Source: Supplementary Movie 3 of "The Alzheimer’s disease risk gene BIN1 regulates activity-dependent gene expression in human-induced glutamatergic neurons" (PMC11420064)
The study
The authors compare isogenic human induced pluripotent stem cell lines with normal, reduced or no BIN1, grown as cerebral organoids or as neuronal cultures, and examine gene expression, electrical activity, synapses and calcium. The neurons filmed here (ASCL1-hiNs) are made by inducing ASCL1 in neural progenitor cells; human cortical astrocytes are then added to support them.

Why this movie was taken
It belongs to the real-time calcium imaging of these cultures. It should be the BIN1 wild-type culture, with Movie 4 the knockout, going by the order in the legend; no genotype label is visible in the frames shown. Cells are at 4 weeks of differentiation and loaded with Oregon Green BAPTA, a dye that brightens when intracellular calcium rises. Single greyscale panel; neurons and astrocytes are not marked separately. No stimulus is described. The series has 1000 frames, played at 100 frames per second; the real frame interval and scale are not given.

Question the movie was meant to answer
Does calcium change over time in these cells without stimulation and, if so, in which cells, how often, and with what timing between neighbouring cells?

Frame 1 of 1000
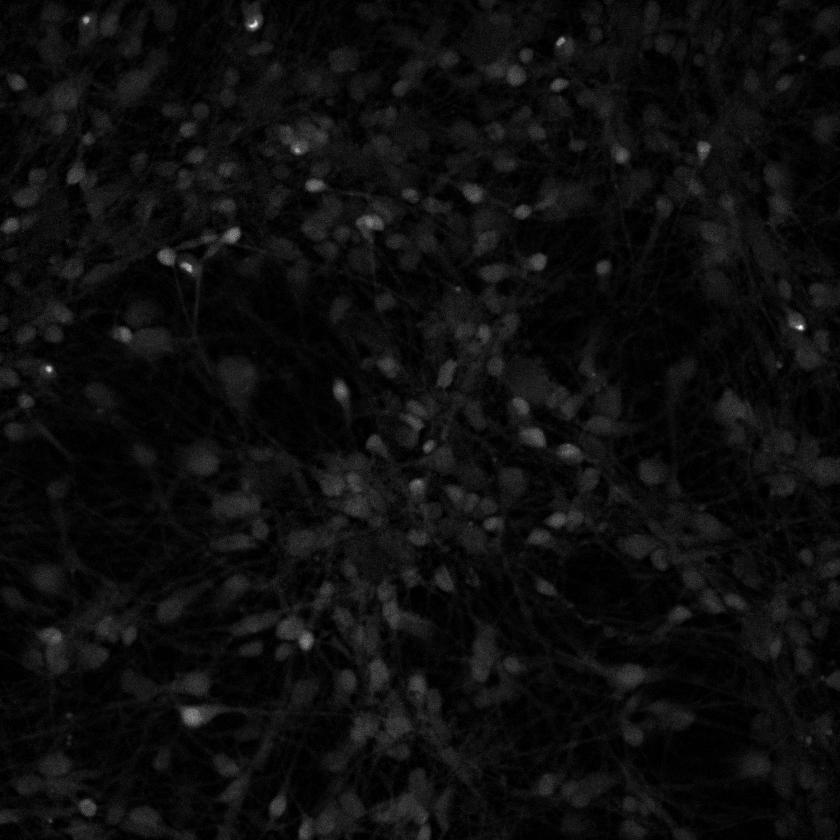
This culture is a human neural network mostly at rest: induced neurons, four weeks into differentiation, growing with the cortical astrocytes that support them. Small, compact somata, some tapering into a single long process, are probably neurons; the larger, dimmer, blurred bodies may be astrocytes or cells lying out of focus, since nothing marks the two types. Somata gather in loose clusters, and fine neurites cross the sparser ground between them, giving the cells routes for synaptic contact.

In neurons generally, firing opens voltage-gated calcium channels, so cytosolic calcium jumps quickly and then falls as pumps and exchangers clear it; astrocytes usually show slower rises, largely from internal stores. Oregon Green BAPTA follows both. With no stimulus described, the recording asks which cells generate such rises on their own, how often, and whether neighbours do so together, presumably in the BIN1 wild-type line.

Most somata are now dim and fairly even, consistent with low resting calcium. A scattered minority are brighter. One neuron of the upper-left group is bright along the branch below it too, so it may be carrying calcium from firing just before the recording began. Others show intense spots, which could equally be heavier dye loading, dye trapped in organelles or an unhealthy cell. Only change over time will identify active cells.

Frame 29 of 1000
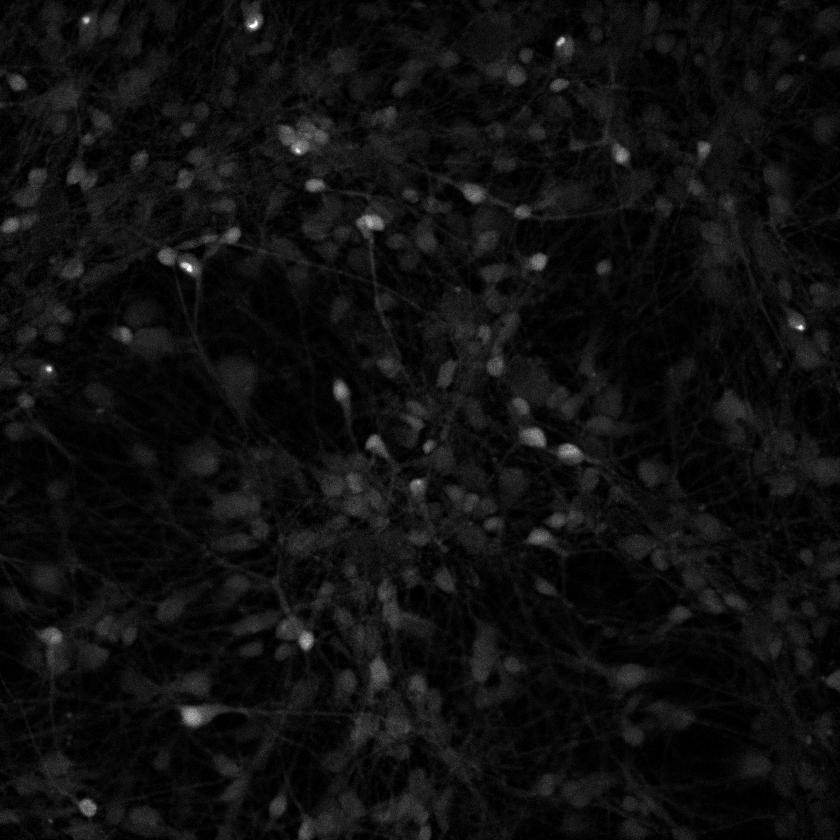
A subset of cells, most likely neurons, has begun a shared calcium rise, with no stimulus described. The culture was not wholly silent before it: the upper-left neuron with the lit branch loses calcium from frame 1 to about 23, ending an earlier event of its own, and the lower-left neuron's process brightens briefly near frame 5. Recruitment is staggered: one or two compact somata brighten first, around frames 10 to 20, then many more across the culture by frames 24 to 29, including several in the central cluster and the upper clump. Neurites join in: the long process descending from a tapering cell lights up along its length at about the same time as the soma, and other fine fibres become visible between clusters.

Calcium rising in soma and process together suggests action potentials opening voltage-gated channels throughout the cell, and the near-coincident onset suggests synaptic recruitment, though a common drive could do the same. The large, dim cells and many small somata stay unchanged beside active ones, which argues against a focus or illumination shift and shows that participation is selective. No clear collective decay is visible yet, so the event's duration remains open. Some intense spots barely change, consistent with trapped dye.

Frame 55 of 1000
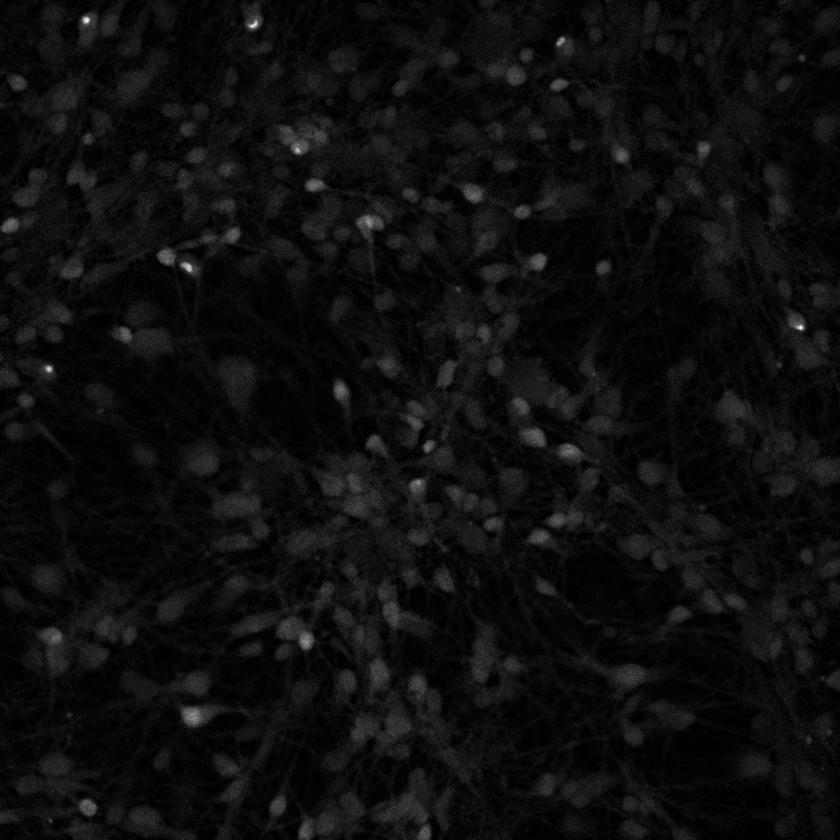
The shared calcium event is now ending, as the recruited cells, probably neurons, bring cytosolic calcium back down. Somata that lit up together, including the upper clump and the central pairs, dim gradually from about frame 33 to 55. Long processes fade too: the one below the tapering upper cell and the horizontal one in the lower left are clear at frame 29 but faint or lost by frame 55, while their somata stay above the background.

Thin neurites have more membrane per volume than a soma, so pumps and exchangers probably empty them faster, although a fine, weakly stained fibre also drops below detection sooner. The fall is smooth and slower than the main rise, as expected if firing has stopped or thinned out and clearance, slowed by dye buffering, sets the pace. The large, dim cells hold steady, which argues against bleaching as the main cause and gives no sign of a delayed astrocyte response. No second collective rise appears.

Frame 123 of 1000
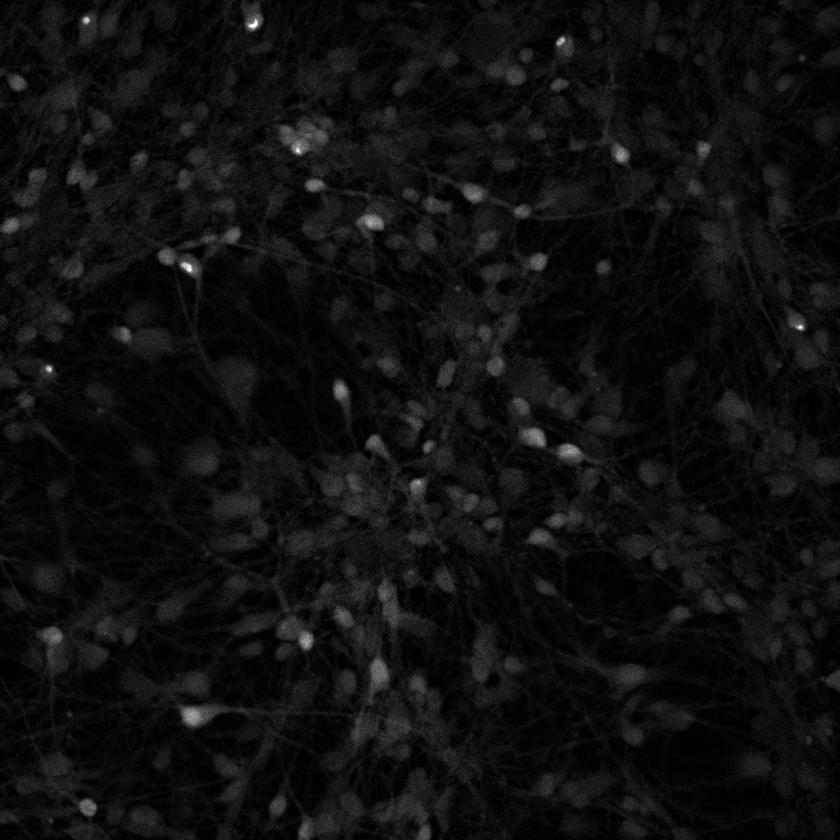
The network is firing collectively again, so the first event was not a one-off. Calcium clearance continues through a stretch that is quiet for most cells, but a few neurons fire on their own: the left neuron of the central pair near frame 93, the lower-left neuron and its process near 99, and the right neuron of the pair from about 102. This last cell reaches its full burst level by about 115, ahead of the rest, and the isolated tapering neuron shows a small early step near 112. Calcium then rises in many compact somata across the culture, most within about four frames around frame 120, some 94 frames after the first collective rise.

Neurites stand out most: the lower-left neuron's process lights again, and fine fibres link the upper somata and cross the open ground. This fits spikes invading the processes, where a high surface-to-volume ratio lets calcium climb quickly, and supports the earlier explanation for their fast fading.

The early risers could be leaders or simply more excitable; recurrent synapses probably spread the activity. The long descending process below the upper clump, lit in the first event, stays at its resting level although the tapering soma above it brightens, so the two need not act together. The large, dim cells remain steady, so an astrocyte trigger is not apparent.

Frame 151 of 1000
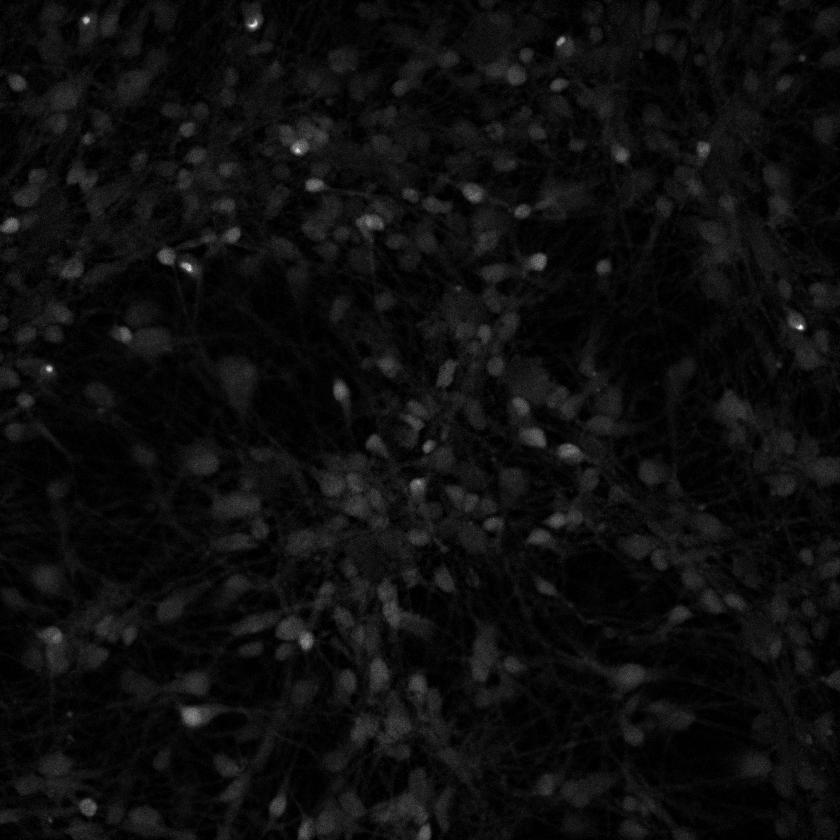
The network's second collective event is ending, and the active cells, probably neurons, are clearing their calcium. Somata peak at about frames 123 to 128 and dim gradually by frame 151, including the upper clump, the lower-left neuron and several central cells. This takes about as long as the first decline, so both bursts seem to end in a similar way: firing stops or thins out, perhaps through synaptic depression or potassium currents, and pumps and exchangers then set the pace.

Processes lose signal unevenly. The lower-left neuron's long process fades within about 10 frames, whereas the oblique fibre crossing the open ground persists until about frame 140. The left-hand soma of the upper-left group, from which that fibre runs, also holds its calcium longest, so this neuron probably keeps firing after its neighbours stop. The descending process below the upper clump shows no change as the soma above it dims: it took no part in this burst, and only its resting dye is visible.

The large, dim cells show no delayed response, and no new collective rise has begun.

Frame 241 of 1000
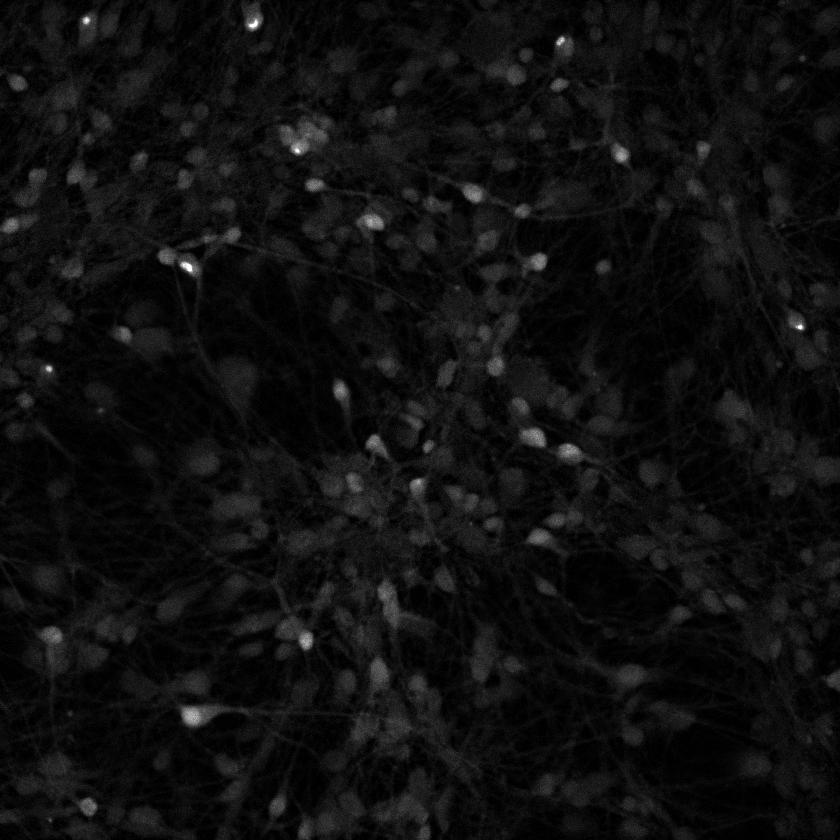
The network is firing together for a third time, after a long stretch in which most active cells, probably neurons, slowly cleared calcium. The main rise falls between frames 231 and 241, about 115 frames after the second. The spacing is similar to the earlier gap of 94 but not clock-like, as expected if recurrent excitation can reignite only once synaptic depression or potassium currents have worn off.

The pause contains scattered firing by single neurons. The lower-left neuron and its process brighten near frames 187 and 213, the right-hand neuron of the central pair near 193, and the tapering neuron below the upper clump slightly near 197, none of them recruiting the rest. The isolated tapering neuron stays flat until the burst, which weakens it as a candidate leader.

Many of the same routes light up again: the lower-left neuron's process, the branches below the upper-left group, the oblique fibre across the open ground and the fibres linking upper somata. Repeated use favours a stable set of participating neurons. The descending process below the upper clump again stays at rest. Other compact somata stay flat, and the large, dim cells again show no clear rise.

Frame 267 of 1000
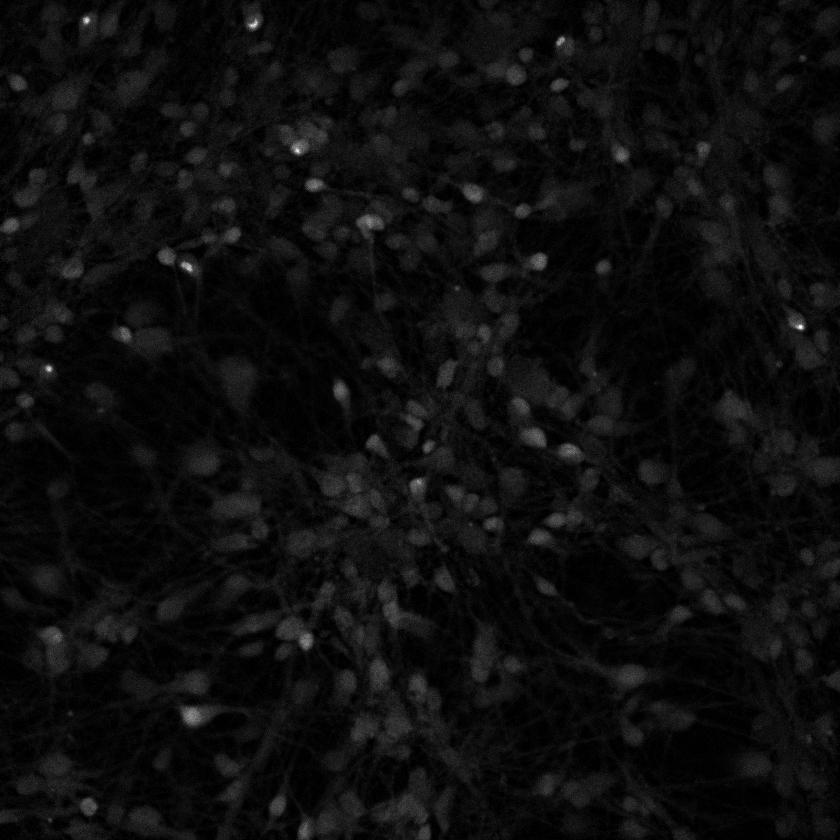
The network's third collective event is ending, and most participants are clearing calcium while one neuron fires late and alone. The lower-left neuron's long process is nearly gone by frame 250, the oblique fibre and the branches below the upper-left group fade by about frames 254 to 258, and somata dim more slowly, much as after the first two events.

Against this decline, the descending process below the upper clump lights along its whole length between about frames 245 and 251, peaks near 252 and falls by about half by 263. A small body at the edge of the tapering soma brightens with it, while the rest of that soma keeps dimming. The process therefore very probably belongs to a second neuron overlapping the tapering one, rather than to the tapering neuron itself. This would explain why it stayed dark in the last two bursts while the tapering soma lit up. The late neuron may have been recruited slowly through synapses, or may have fired by chance just after the burst.

The large, dim cells remain steady, with no sign of a delayed astrocyte response.

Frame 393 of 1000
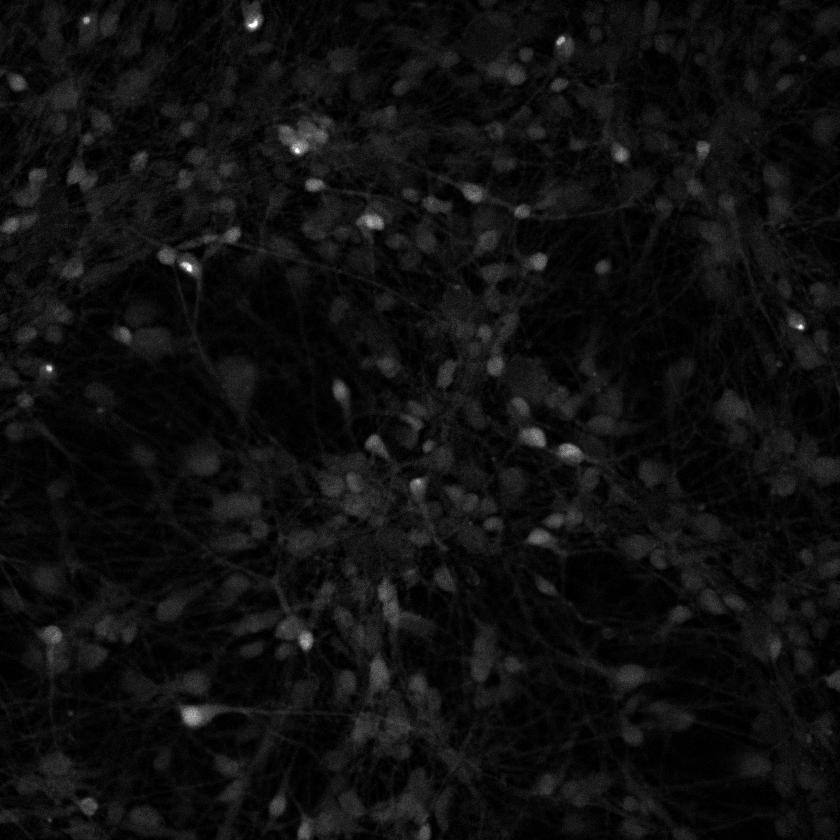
The network is in its fourth collective event, after its longest pause so far. Calcium rises in many compact somata, probably neurons, around frame 390, about 155 frames after the third event, against about 94 and 115 before. Familiar routes light up again: the lower-left neuron's process, the branches below the upper-left group, the oblique fibre and the fibres linking upper somata.

The pause was not silent. At about frames 327 to 337 a handful of neurons rise at nearly the same time: the right-hand neuron of the central pair reaches its full burst level, joined by the lower-left neuron, an upper-central soma and a lower-central one. The whole-field signal climbs only about an eighth as far as in a burst. Near frame 351 the right-hand neuron of the upper-left group fires alone, lighting its own branch but not the oblique fibre. The upper clump and lower-left neuron then brighten from about 375. Local activity therefore need not ignite the whole network, perhaps because recurrent excitation had not yet recovered.

The tapering neuron below the upper clump joins the burst while the descending process beside it stays at rest, again consistent with two cells. The large, dim cells remain steady.

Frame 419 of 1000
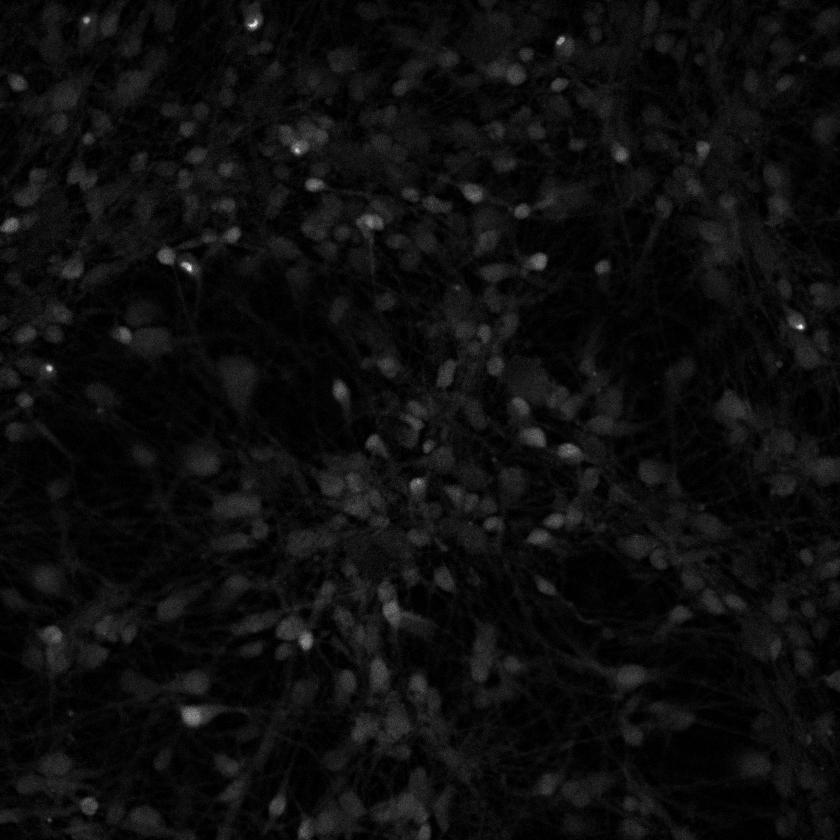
The network's fourth collective event is ending much as the earlier ones did, so the longer pause before it did not visibly prolong the burst. Calcium stays above half its peak for about 16 frames, as in the earlier bursts. Participating cells, probably neurons, dim gradually, including the upper clump and the central pair. The lower-left neuron's long process is mostly lost by about frame 410, and the oblique fibre and upper-left branches fade by about 415.

The left-hand soma of the upper-left group is again the slowest of those followed, still above half its peak until about frame 425, well after the oblique fibre running from it has faded. Clearance from a bulky soma would be slower than from a thin process, and this cell may also fire a little longer than its neighbours.

The tapering neuron below the upper clump dims with the rest. The descending process beside it does not change: it sat out this burst and shows no late firing of the kind that followed the third. Its resting dye only stands out more as the surrounding neurites dim.

The large, dim cells stay steady, with no delayed astrocyte response apparent.

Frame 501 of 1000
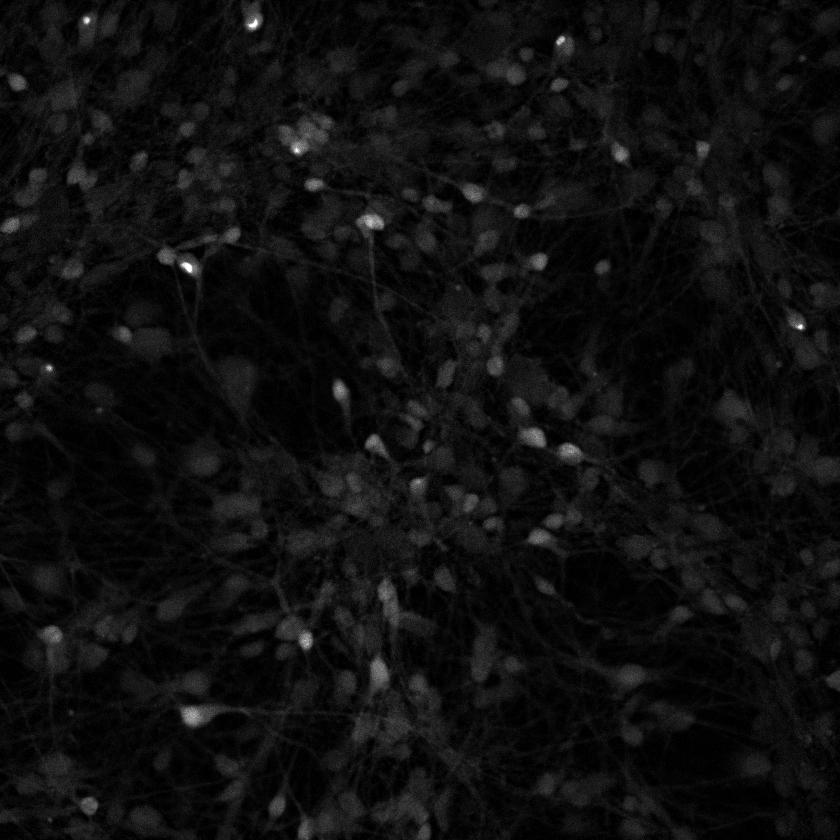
The network is in its fifth collective event, about 106 frames after the fourth, so the preceding 155-frame pause now looks like an outlier rather than the start of a slowdown. Calcium falls or holds in most cells until the broad rise between 491 and 501, but single neurons fire in between: the left neuron of the central pair near 443, the lower-left neuron near 453, and the tapering neuron below the upper clump with the brightest upper-left soma near 463. An upper-central soma reaches nearly its full burst level by about 483. Such activity may help bring the network to threshold, though none of it did so at once.

The upper-left branches, the lower-left neuron's process and the fibres linking upper somata light up again, as expected if spikes travel through the same connected neurons. The descending process below the upper clump now brightens along its whole length, within a frame or two of the median neuron. The cell it belongs to has thus rejoined the burst, after sitting out the second and fourth and firing late after the third. Its participation varies, while the tapering soma overlapping it takes part every time.

Many other compact somata stay flat despite the burst, and the large, dim cells remain steady.

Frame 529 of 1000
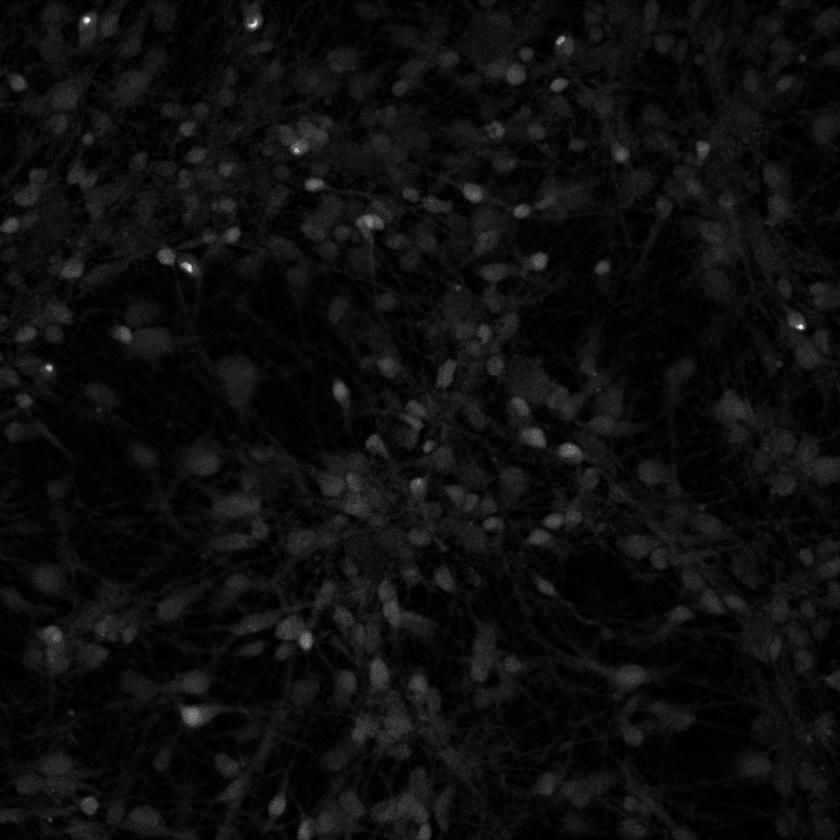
The network's fifth collective event is ending, and the participants, probably neurons, are clearing calcium over about the same span as before. Five similar declines suggest that burst ending is a stable property of this network, whereas the interval before each burst varies more. Somata in the upper clump, the centre and the lower-centre group dim gradually. The lower-left neuron's long process is largely lost by about frame 515, as are the oblique fibre and most of the upper-left branches.

The neuron that owns the descending process below the upper clump now follows the shared timing. The process holds until about 506, then its near and far parts lose half their signal together by about 515. A faint stretch near the soma is still visible at 529. That part is thicker, holds more dye and is faintly visible even between bursts, so it gives little evidence of slower clearance.

The large, dim cells remain steady, again with no apparent astrocyte response.

